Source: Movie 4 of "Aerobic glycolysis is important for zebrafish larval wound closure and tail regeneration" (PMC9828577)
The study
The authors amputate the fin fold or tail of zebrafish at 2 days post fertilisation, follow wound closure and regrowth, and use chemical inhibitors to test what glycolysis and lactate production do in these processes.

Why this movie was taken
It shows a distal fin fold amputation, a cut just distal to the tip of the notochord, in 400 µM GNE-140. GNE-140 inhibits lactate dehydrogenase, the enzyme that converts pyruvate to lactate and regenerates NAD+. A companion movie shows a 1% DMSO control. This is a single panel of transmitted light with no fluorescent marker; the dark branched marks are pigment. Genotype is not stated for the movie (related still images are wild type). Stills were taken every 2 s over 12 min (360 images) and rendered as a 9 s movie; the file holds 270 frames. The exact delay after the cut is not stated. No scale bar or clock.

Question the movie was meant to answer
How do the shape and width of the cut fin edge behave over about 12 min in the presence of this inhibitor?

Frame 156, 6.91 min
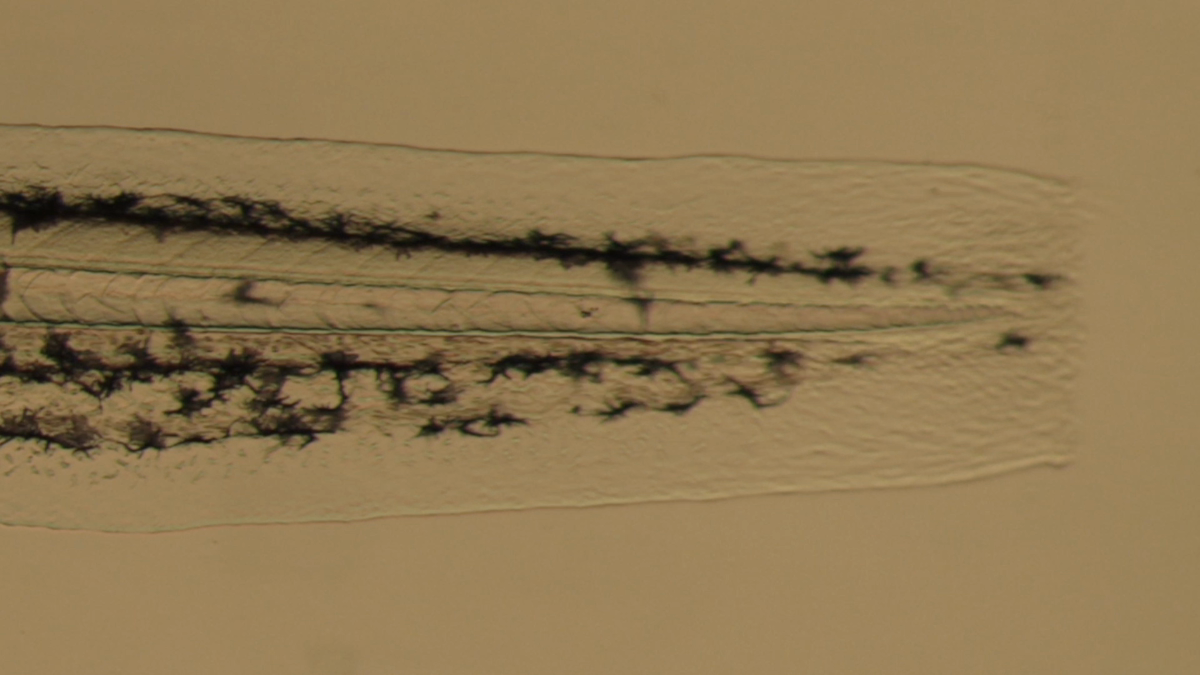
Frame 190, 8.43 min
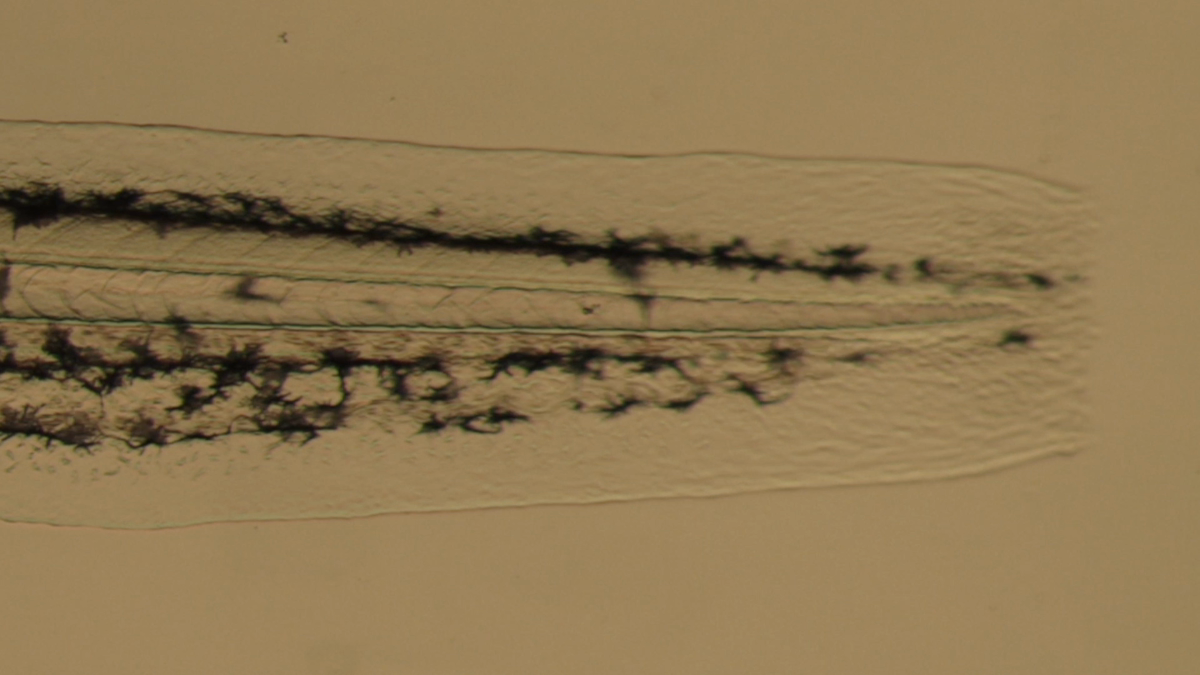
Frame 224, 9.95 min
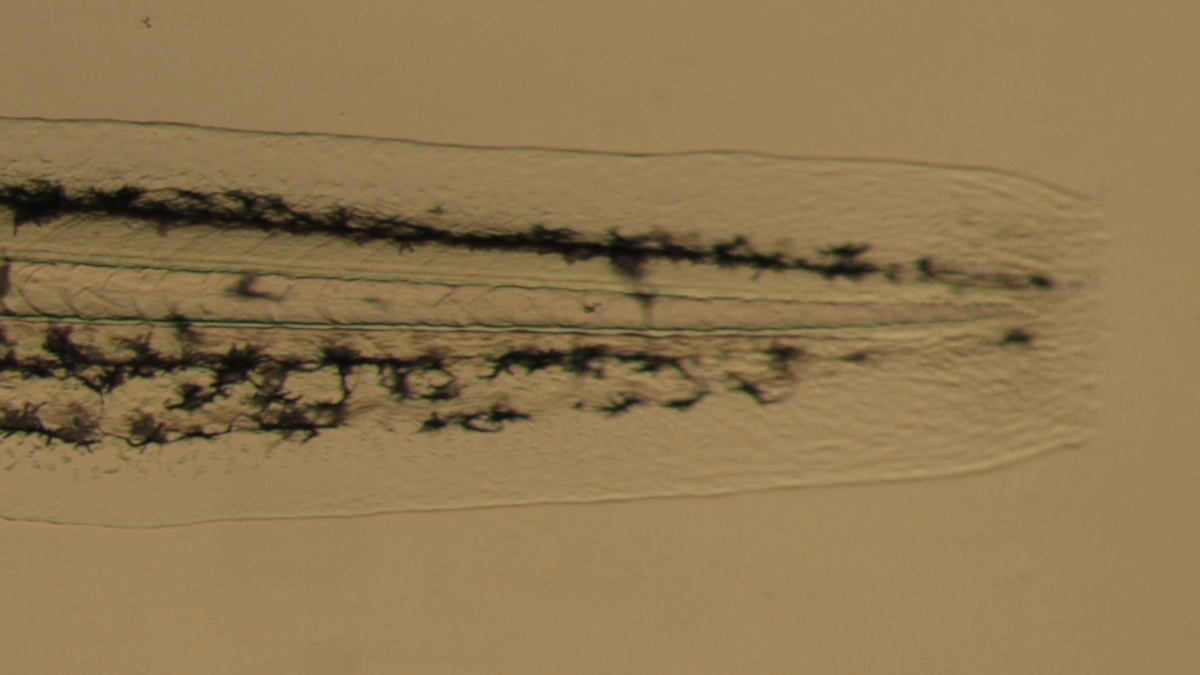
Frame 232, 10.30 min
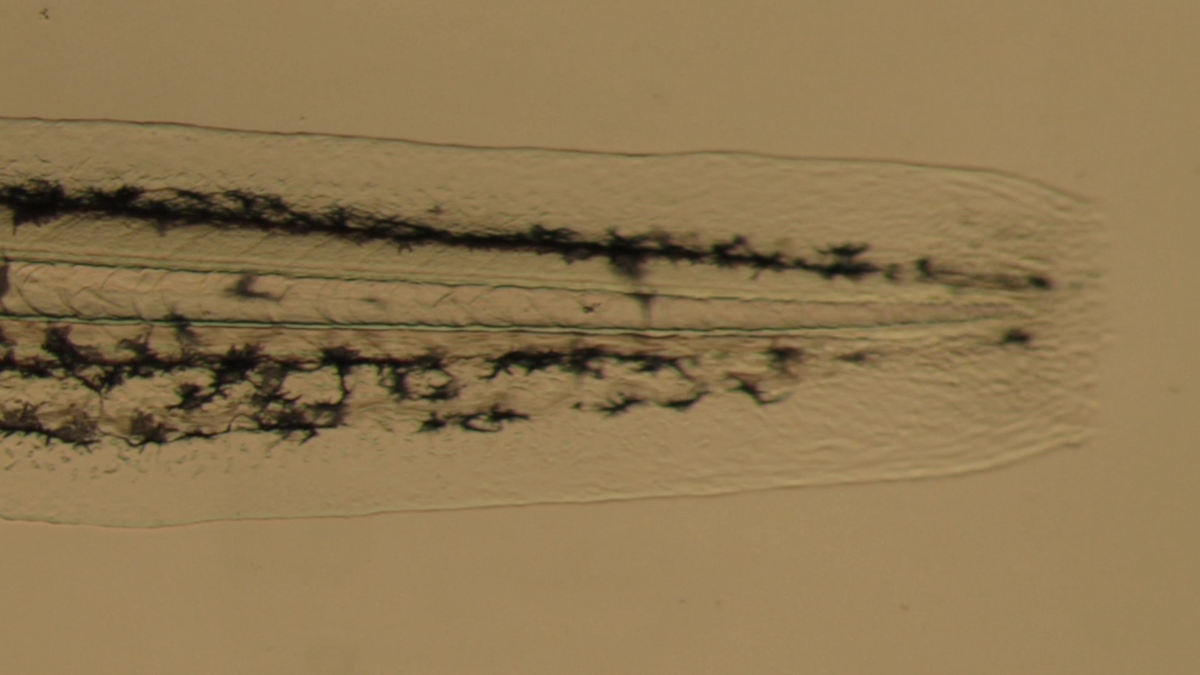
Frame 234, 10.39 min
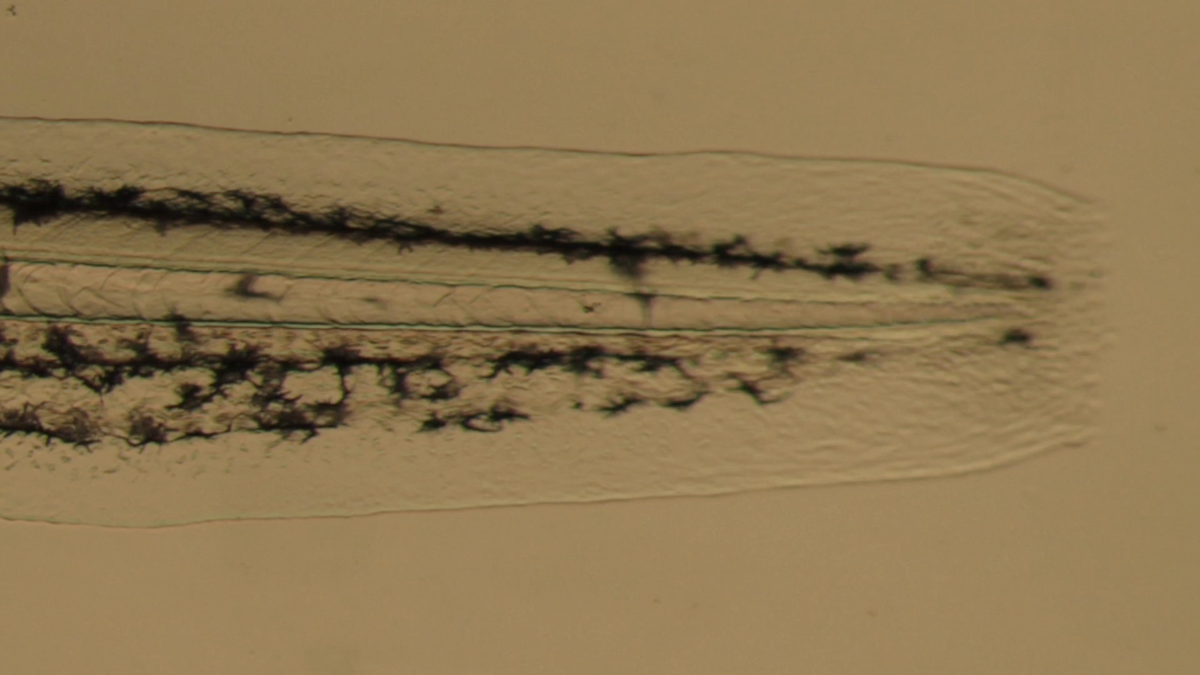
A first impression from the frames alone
Pigment specks separate from the dorsal melanophore and travel outward with the rim. Seen: a tip that first looks continuous with the melanophore later lies beyond it as faint specks, the outer one advancing with the rim while the cell body stays near the notochord tip. Inference: the layer holding the specks moves distally past the layer holding the cell body, so the stump may be shearing between epidermis and interior rather than deforming as one sheet. The specks could be a stretched or torn melanophore process, or pigment debris carried by epidermal cells. A natural tracer of layer-specific motion is useful in an unlabelled movie.

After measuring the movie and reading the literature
Healing fin edge carries pigment off a cell
In one cut zebrafish fin, a pigmented strand beside the last black pigment cell was drawn out, lost its visible link to the cell within about half a minute and split in two, with the outer piece riding the moving edge while the cell body stayed put.

What could not be tested comes first. Without a membrane label or depth, this movie cannot show whether a cell process broke or which tissue layer moved, and the texture test of layer sliding came out undecided.

What is seen is one event, in 1 of 4 fish and at 1 of 2 distal pigment cells in this fish. The last dorsal pigment cell already carries a dark process toward the wound in the first frame; it, not debris, becomes the specks. With the trunk pigment registered, the cell body advances about 12 pixels and stops, while the rim advances about 60. The process is drawn out between them. Between frames 184 and 193, about 24 seconds, the link beside the cell clears. Pigment in the strand stays steady across the gap (42.6 to 43.0 units) but shifts outward, and the cell-body zone gains none (140.8 to 135.8), which argues against withdrawal into the cell. The total does drift, from 36.0 before to 30.4 later, so conservation is only local in time. Focus does not jump. The strand then divides; the inner piece stalls and the outer moves 21 pixels with the rim.

Counting the other movies, the untreated fish also carries a dark fragment to the rim, its distance growing from 20 to 76 pixels, but gradually. DMSO and oxamate show no departing fragment, with reduced sensitivity. Carrying-off is therefore 2 of 4 fish and does not require the inhibitor; the abrupt break is 1 of 4, and its cause is open. Against a general rule, the ventral pigment cell in the same fish releases nothing although its rim moves as far.

Sliding of epidermis over the interior is the first reader's inference. Texture far from the midline outruns the cell body, and the inner speck stalls near moving texture; but near the midline texture barely outruns the cell, and movement rises toward the rim. One sheet pinned at the notochord and stretched would also do. An adjacent fragment, or a clear bridge remaining, is not excluded.

The source paper's passages, Figs 4-6, S3, S4 and Table S1 do not report this. The S3 GNE-140 still is another fish and shows no isolated speck. The nearest paper opened reports burn injury, where sensory axons are dragged with basal keratinocytes and damaged while their cell bodies stay still (PMC11361710); rapid epidermal movement to tailfin wounds is established (PMC7721437). What is left as new is the pigment-cell version after a cut, seen once. Searches found no report of it, but these cover open titles and abstracts only. It is a modest, real event, and a warning against using rim pigment as a drift reference.

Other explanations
(a) One sheet stretching unevenly, pinned at the notochord, no sliding. For: texture displacement rises toward the rim, and near the midline at the body's own x it barely exceeds the cell (+1.5 and +3.4 px at y 325 and 342, f70-181, against about +6 for the body template from f61 to f181). Against: texture farther from the midline at that x moves +14 to +24 (y 385-400), and in f181-265 texture at x 1050, y 325 moves +18 while the inner speck, about 25 px away, moves about 0. These are different rows, and one of the rows at the body's x shows -2.9 px (y 265, f130-220), so drift or focus mixing is possible. 0.5.
(b) A separate small pigment cell or fragment lying against the melanophore. For: the untreated fragment looks distinct and paler early. Against: continuous strand until f180 in the main movie. 0.3.
(c) Pigment moving inside an intact process whose clear part stays as an invisible bridge. Withdrawal into the cell body is disfavoured, since the body zone gains nothing; outward movement inside an intact process is not excluded. 0.2.
(d) External debris: attached from frame 1 and moves with tissue; below 0.03.
(e) Focus or roll: no jump at the event, and slow roll cannot make a local gap in 24 s; 0.05.
(b), (c) and breakage are alternatives; (a) and sliding are alternatives about the tissue.

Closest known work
Nearest, opened in passages: PMC11361710. After a burn, zebrafish sensory axons are displaced with migrating basal keratinocytes and damaged while their cell bodies do not move. Same: a thin process in moving epidermis with a fixed soma. Differs: axons, burn, labelled layers. Left as new: a pigmented strand beside a melanophore doing this after a cut, in 1 fish, with an abrupt gap. That paper uses non-moving pigment for drift correction.
PMC7721437, opened in passages: rapid basal-cell migration after tailfin laceration; cites Gault 2014 for active basal migration with superficial purse-string contraction within seconds. No melanophore result seen.
PMC3527495, opened in passages: tissue velocity fields and mesenchymal migration over hours; no pigment-fragment result seen.
PMC6602581, opened in passages: mesenchyme and fibres after fin injury; none seen.
PMC7461560, not opened: melanocytes secrete melanosome clusters from dendrites, not a wound-movement result.
Searches in checks gave no match by title and opening.

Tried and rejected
First crop missed the dorsal cell. Automatic rim tracking fails where debris passes, and threshold centroids fail after about f220. Backward tracking of the outer speck merges with the inner before about f205. Automatic tracking of the control fragment jumped between objects and was replaced by hand-seeded local centroids. Colour did not identify the specks: lower green density also occurs at the ventral melanophore. Texture tracking did not settle sliding versus stretch. First attempt at DMSO and oxamate kymographs ran out of memory and was redone. Withdrawn: that the Fig. S3 GNE-140 still resembles this fish, and that the behaviour as a whole does not need the inhibitor.

